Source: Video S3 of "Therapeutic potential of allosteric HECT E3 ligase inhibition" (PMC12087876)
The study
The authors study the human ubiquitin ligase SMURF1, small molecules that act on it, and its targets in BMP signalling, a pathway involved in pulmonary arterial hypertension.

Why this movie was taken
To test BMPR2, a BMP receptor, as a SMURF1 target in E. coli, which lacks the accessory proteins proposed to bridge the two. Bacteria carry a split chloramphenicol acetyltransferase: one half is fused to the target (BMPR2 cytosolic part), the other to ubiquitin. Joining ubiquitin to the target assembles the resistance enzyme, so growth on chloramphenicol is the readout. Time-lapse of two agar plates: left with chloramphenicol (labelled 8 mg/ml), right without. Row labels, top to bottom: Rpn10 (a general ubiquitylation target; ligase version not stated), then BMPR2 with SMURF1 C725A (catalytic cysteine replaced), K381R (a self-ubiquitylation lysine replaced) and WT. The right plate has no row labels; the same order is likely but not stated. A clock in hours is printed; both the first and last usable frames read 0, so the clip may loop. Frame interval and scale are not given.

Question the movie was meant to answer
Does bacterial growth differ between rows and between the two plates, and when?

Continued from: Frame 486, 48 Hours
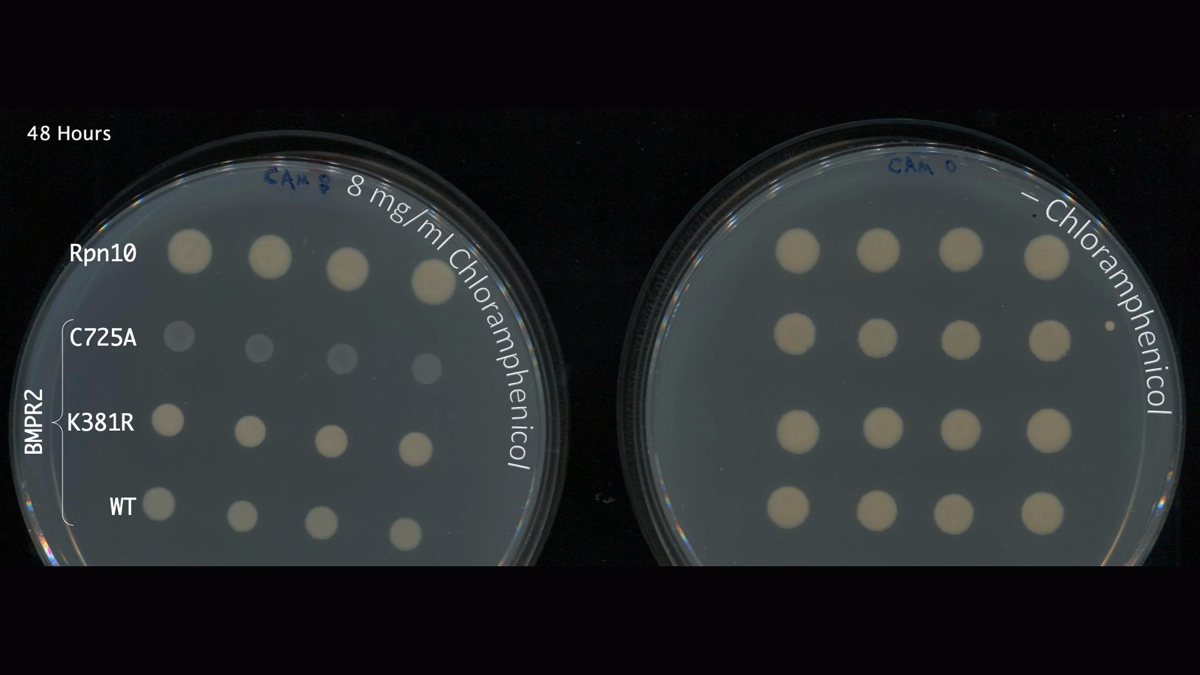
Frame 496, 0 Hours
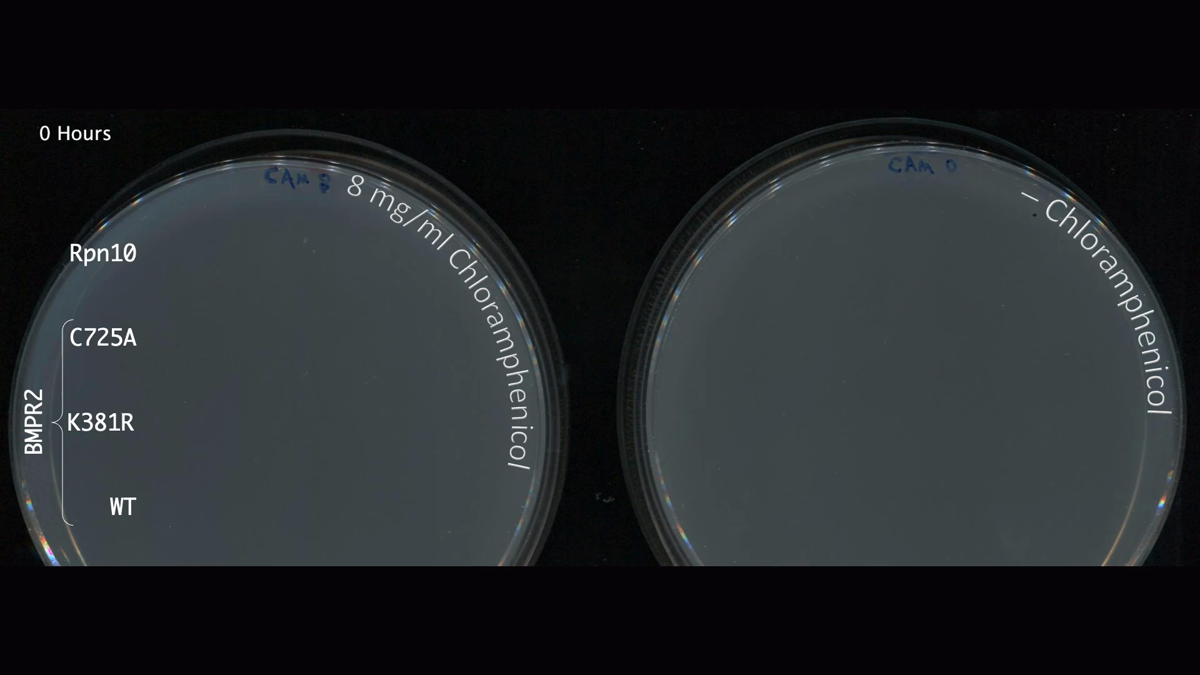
The bacteria do nothing new here: all strains hold their 48-hour density until the clock returns to 0 and both plates go blank at once. Lysis or drug killing could not clear dense spots, including the drug-free ones, in a single step, so the clip has simply restarted.

Setting the end beside the start, every visible spot, and the stray colony near the drug-free rim, arose from cells too sparse to see at plating. The final density on chloramphenicol therefore reflects growth, not inoculum. WT ends more than twice as dense as C725A in all four spots, which points to catalytic transfer by WT SMURF1.

The movie thus supports SMURF1 ubiquitylating BMPR2 without the proposed bridging proteins, and K381R giving more output. It does not show ligase levels or modified lysines; blots and a K381R/C725A double mutant would test whether K381R's gain requires catalysis.

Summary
These E. coli carry a transplanted ubiquitin pathway. When the ligase passes ubiquitin to the target, the two halves of chloramphenicol acetyltransferase join, the drug is acetylated and ribosomes keep working, so growth reports conjugation. The plates are pictured once per printed hour. At 0–1 hours the cells were too sparse to see on either plate. Without drug, all four rows emerged between 4 and 6 hours and were well defined by 8, so every strain was viable. On chloramphenicol, Rpn10 cells appeared near 6 hours, K381R cells as a trace at 8 and plainly by 10, and C725A and WT cells together around 11. By 21 hours Rpn10 matched its drug-free counterpart in density, K381R formed well-defined spots, and WT, which left C725A behind at about 19 hours, was about a third denser. WT then kept thickening to the end, reaching more than twice C725A's density and about four-fifths of K381R's, while C725A rose only very slowly. Rpn10 and drug-free interiors levelled off, but their margins kept spreading. The return to blank plates at 0 hours is the clip restarting. SMURF1's catalytic cysteine thus probably passes ubiquitin to BMPR2 here, and K381R probably relieves a limit set by self-ubiquitylation.

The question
Yes, growth differs between rows and between plates. Without drug, the rows emerge within about an hour of each other and stay similar. On chloramphenicol, Rpn10 leads at 8 hours, K381R emerges about three hours before the other BMPR2 strains, and WT is denser than C725A in all four spots from about 19 hours, nearly twofold by 28. The 8, 14 and 28 hour frames show this ranking best. Later, interior density no longer separates K381R from Rpn10, and WT closes on K381R. The movie answers the growth question clearly, but the molecular one only partly. It supports SMURF1 modifying BMPR2 without the proposed bridging proteins, since E. coli lacks them. It does not show the conjugate, ligase levels or modified lysines, and the drug-free row order is presumed.

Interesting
First, K381R interiors on drug become as dense as Rpn10's by about 34 hours, yet K381R spots widen only about half as fast. Dividing at a margin, against fresh drug, may need more acetyltransferase than dividing in a crowd that shares detoxified agar. I am fairly sure of the pattern and less sure of the cause. Chloramphenicol dose series and single-cell imaging at spot edges would test it.

Second, WT and C725A emerge together and are indistinguishable until about 18 hours, then WT pulls away for the rest of the movie. Translation may feed back on itself, as protected ribosomes make more ligase and reporter, amplifying a small difference. This is a guess; resistant E. coli under chloramphenicol are known to show growth-rate bistability (PMC10953537). Time-resolved blots and growth under inducible WT SMURF1 would test it.

Third, C725A stays thin from about 28 to 48 hours, gaining little and without spreading resistant patches, although both neighbouring rows keep growing. The cells may be nearly arrested but alive, with weak protection shared by all. I am fairly sure of the near-stall, but not of viability. Replating with and without drug, and a strain lacking ligase, would separate arrest, death and reporter background.

